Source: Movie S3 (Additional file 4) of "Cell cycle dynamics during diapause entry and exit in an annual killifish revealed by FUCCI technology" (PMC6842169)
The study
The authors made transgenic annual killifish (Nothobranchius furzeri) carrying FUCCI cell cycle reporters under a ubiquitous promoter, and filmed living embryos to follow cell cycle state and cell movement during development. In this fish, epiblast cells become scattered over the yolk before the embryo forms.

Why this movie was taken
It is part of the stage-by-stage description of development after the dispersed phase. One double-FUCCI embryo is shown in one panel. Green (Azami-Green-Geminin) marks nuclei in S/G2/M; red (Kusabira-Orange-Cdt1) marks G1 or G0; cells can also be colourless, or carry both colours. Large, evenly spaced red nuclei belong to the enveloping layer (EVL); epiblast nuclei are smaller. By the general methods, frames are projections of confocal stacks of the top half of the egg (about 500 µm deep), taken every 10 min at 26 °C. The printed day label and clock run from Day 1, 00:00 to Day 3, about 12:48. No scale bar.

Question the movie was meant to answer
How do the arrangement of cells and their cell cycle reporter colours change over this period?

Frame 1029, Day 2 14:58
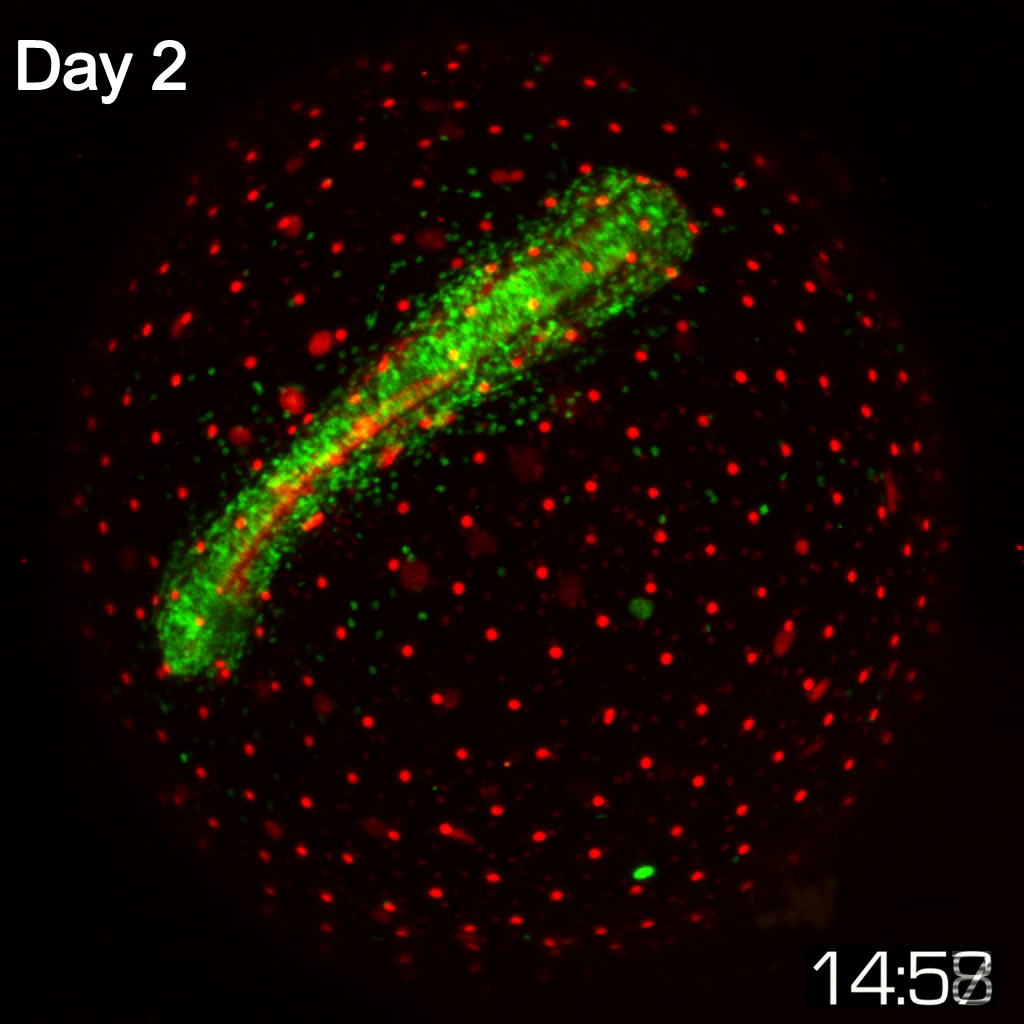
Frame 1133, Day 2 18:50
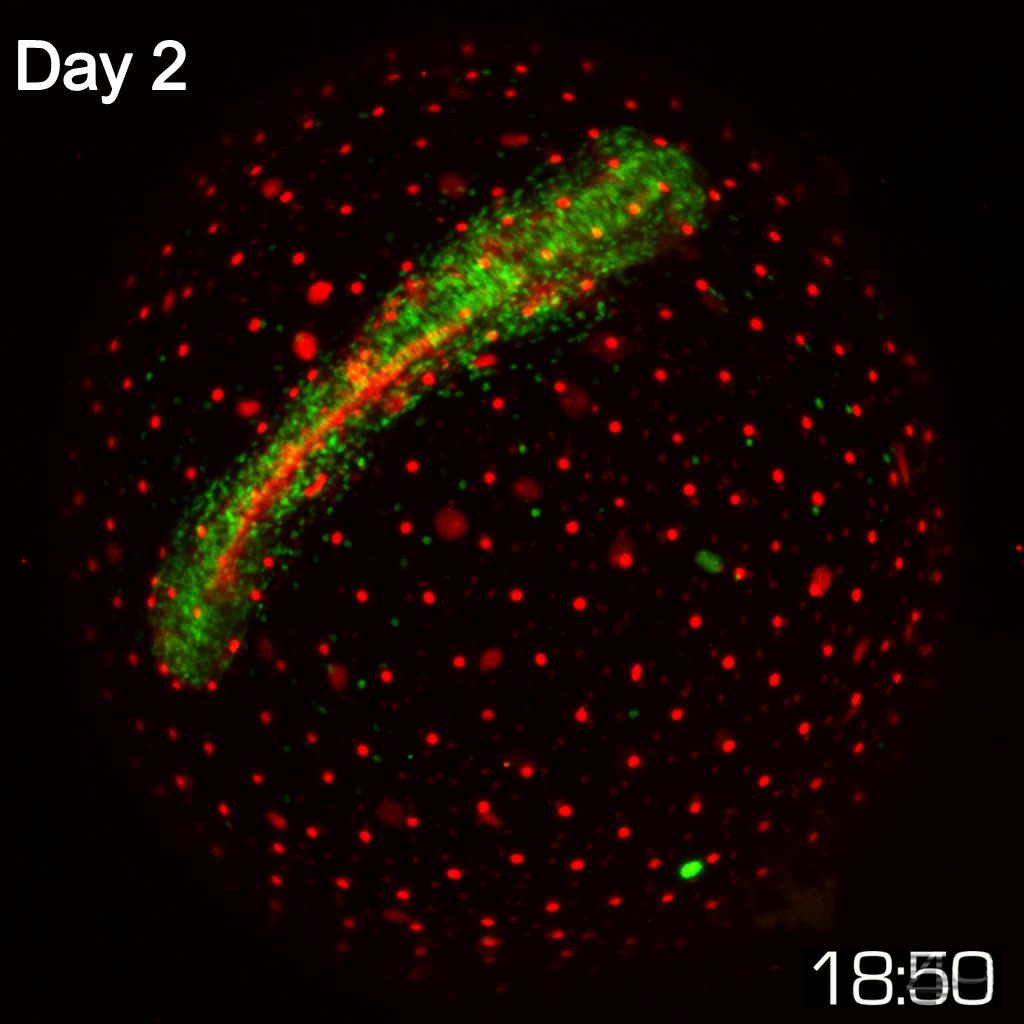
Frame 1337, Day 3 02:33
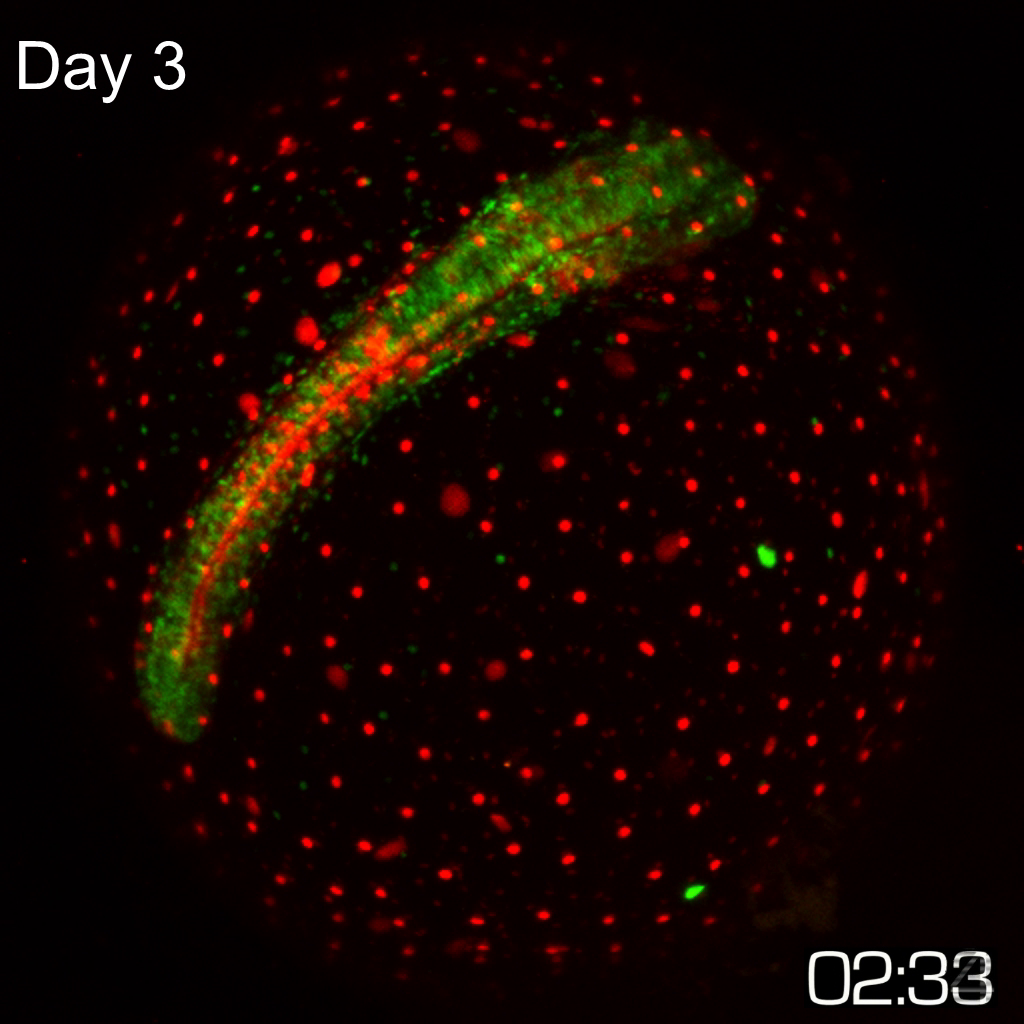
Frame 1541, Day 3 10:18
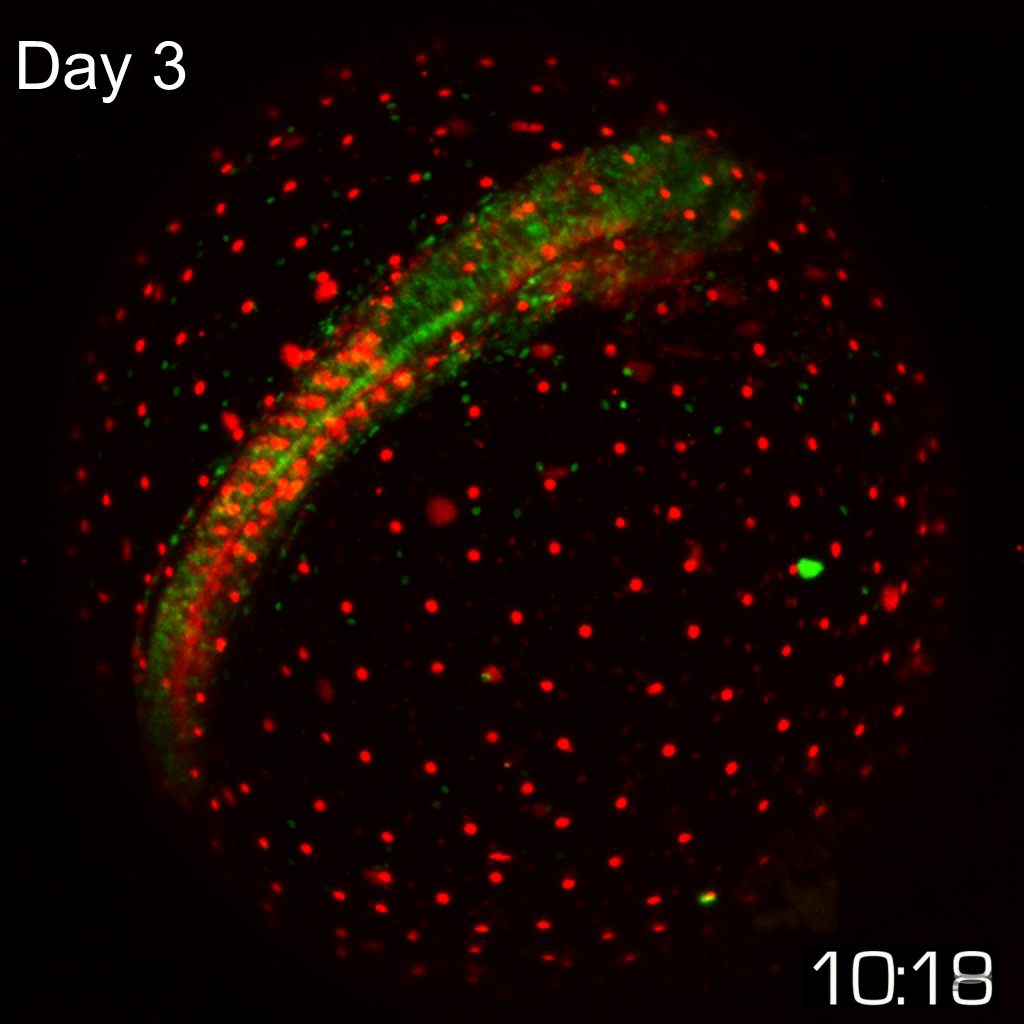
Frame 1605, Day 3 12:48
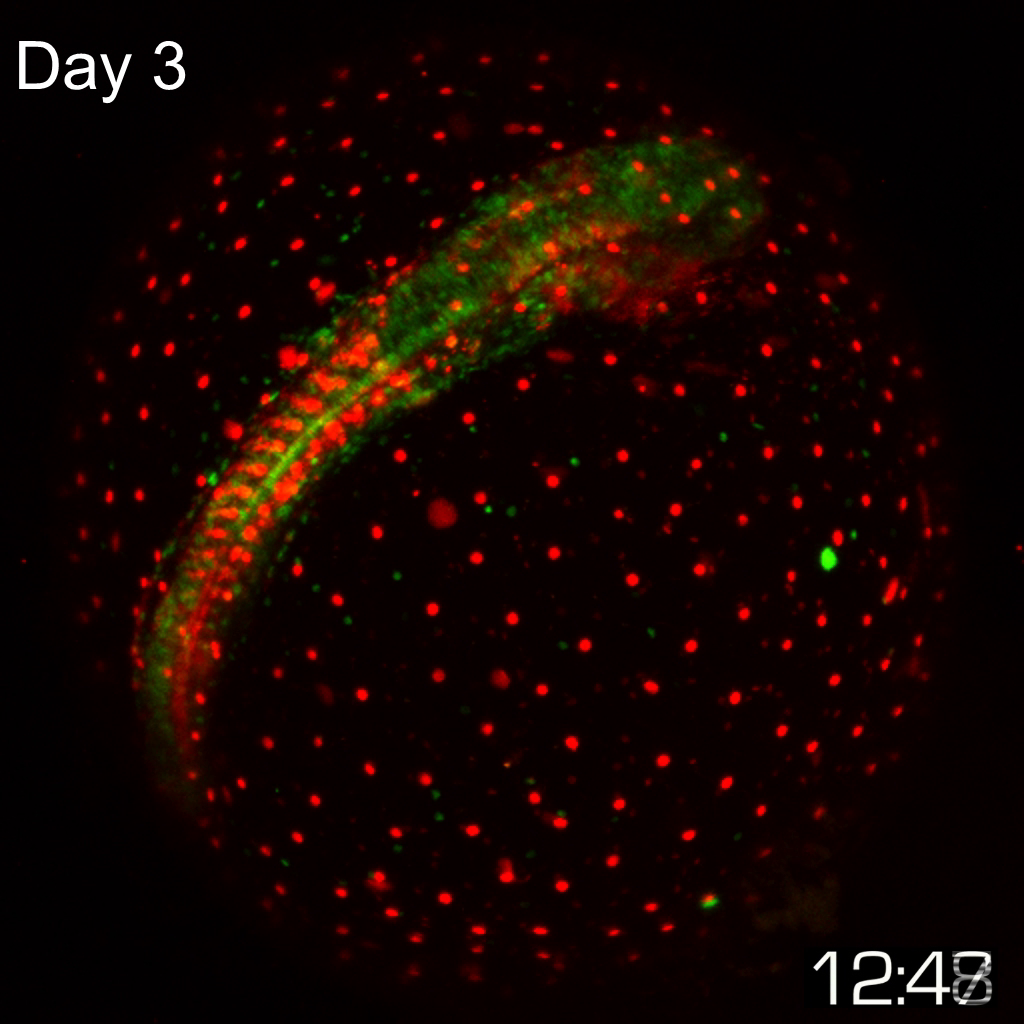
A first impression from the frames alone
Midline passes from Cdt1-only through a mixed signal to Geminin-only, starting at its headward end and earlier than my notes say. Seen: the headward part of the line is Cdt1-bright to mixed near Day 3 00:36, looks mixed near 02:20-04:01, is already a mostly Geminin strip near 05:45, and the strip runs between the forward trunk blocks by 12:48. The notes placed the start near 07:47. A mixed stage on the same track is what a G1-to-S transition predicts in FUCCI. It makes a spinal cord simply condensing above a fading notochord less likely, though overlap of the two layers in projection could still give mixed signal. Inference: these cells wait in G1 for most of a day and then re-enter the cycle in a tailward wave, so Cdt1 here marks a timed pause and not exit. A similar notochord wave is reported in zebrafish. Its presence in an annual killifish would suggest a conserved programme that also has to fit embryos able to arrest.

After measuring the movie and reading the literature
Killifish midline rod switches cell-cycle colour tailward
In one killifish embryo, a thin midline rod, probably the notochord, carries the resting-phase reporter for roughly 15 hours and then switches to the DNA-copying/dividing-phase reporter, starting behind the head and moving tailward over about nine hours, much as reported in zebrafish.

What is missing comes first: no optical sections, tissue marker, EdU, single-nucleus tracks or second embryo. Everything below is one embryo.

A thin midline rod carries the G1/G0 reporter through the second half of Day 2, then exchanges it for the S/G2/M reporter. Enlarged frames show a red line between the somite rows becoming orange and then green, first behind the brain. In the tracked, straightened embryo, red falls in 17 of 17 axial bins, from 02:23 on Day 3 at the head end to 11:40 tailward, about 30 px per hour. Position and time correlate at -0.97, although 3 of 16 steps run backward. Removing flanking red, which tests somite overlap, leaves the order intact. EVL brightness is stable.

Green is weaker evidence. It rises above its flanks convincingly in 15 of 17 bins, but a clean onset exists in only 9, and precedes the red half-fall in 2 of them. A half-rise without flank subtraction was not ordered. Much red remains in the trunk, so 'Geminin-only' fits the head end alone.

The main rival is a green spinal cord condensing above a fading red notochord. Red and green peaks lie within 2 px in 12 of 15 bins, but 7 px apart in two; flanking green falls in 16 of 17. Depth should separate layers sideways in this oblique view (inference). Standard-deviation projections at 10x keep the rival alive.

Notochord identity is inferred from one unsegmented rod ending behind a presumed otic vesicle and from zebrafish. The authors put the red streak 'just below the notochord', so hypochord is open. Red lasts about 15 h by eye. Geminin does not show division; endoreduplication would look alike.

The source paper shows both streaks as stills; I found no replacement or direction described, and Figs 9-14 and Additional files 5 and 8 do not plot it. PMC4256085 reports the same sequence in zebrafish notochord, so this is a new case of a known kind.

One difference deserves a check. In zebrafish the switch is tailward of newly formed somites; here it lies headward of the caudal red blocks at 4 of 4 time points, by 11-13 blocks at first and 3-5 later. Block identity is unproved, and the gain stops after 08:53. The diapause-exit movies cannot replicate it.

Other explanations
1. Two layers swapping in projection (red notochord fading or deepening, green spinal cord or floor plate condensing above): about 12%. Against: within 2 px in 12 of 15 bins in an obliquely viewed embryo, where depth should separate layers sideways (inference); flanking green falls in 16 of 17 bins; sharp head end. For: 7 px in 2 bins; no sections.
2. Hypochord or other ventral midline tissue: about 10%. For: the paper's wording on the red streak. Against: rod width and zebrafish precedent. The wave would stand.
3. Cells sliding along the axis rather than switching: about 5%. No nucleus was followed.
4. Bleaching, gain or focus: under 3%. EVL red stable; red fall survives flank subtraction.

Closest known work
Nearest opened: PMC4256085 (Sugiyama et al. 2014; Results read in part), zebrafish FUCCI. Same: new notochord cells red, then green before vacuolation, through a mixed window that travels posteriorly. Different: single-cell sections; window 'always observed at a position posterior to newly formed somites', whereas here it lies headward of the caudal red blocks at 4 of 4 time points. Left as new: the sequence in an annual killifish (one embryo), its timing, and that possible shift.

PMC2779202 (Sugiyama et al. 2009, zFucci): tried, not in the open collection; it may already show the wave.

PMC6842169 (source; opened): the streaks as stills.

PMC8327291, PMC13615686: search openings only; notochord vacuolation and posterior addition, not FUCCI.

Killifish and medaka searches returned no other notochord cell-cycle paper.

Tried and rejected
EVL phase correlation for registration: tracks drift, not embryo-relative motion. Unsubtracted green half-rise: not monotonic, reported as contrary. Somite overlap as the cause of red loss: rejected, since flank-subtracted red keeps the order. Bleaching and gain change: rejected by EVL control. S4/S5 as replicates: wrong stage. My earlier statements that only one bin was out of order, and that green began up to 2.5 h before red loss in the trunk, were wrong and are replaced by the counts here.

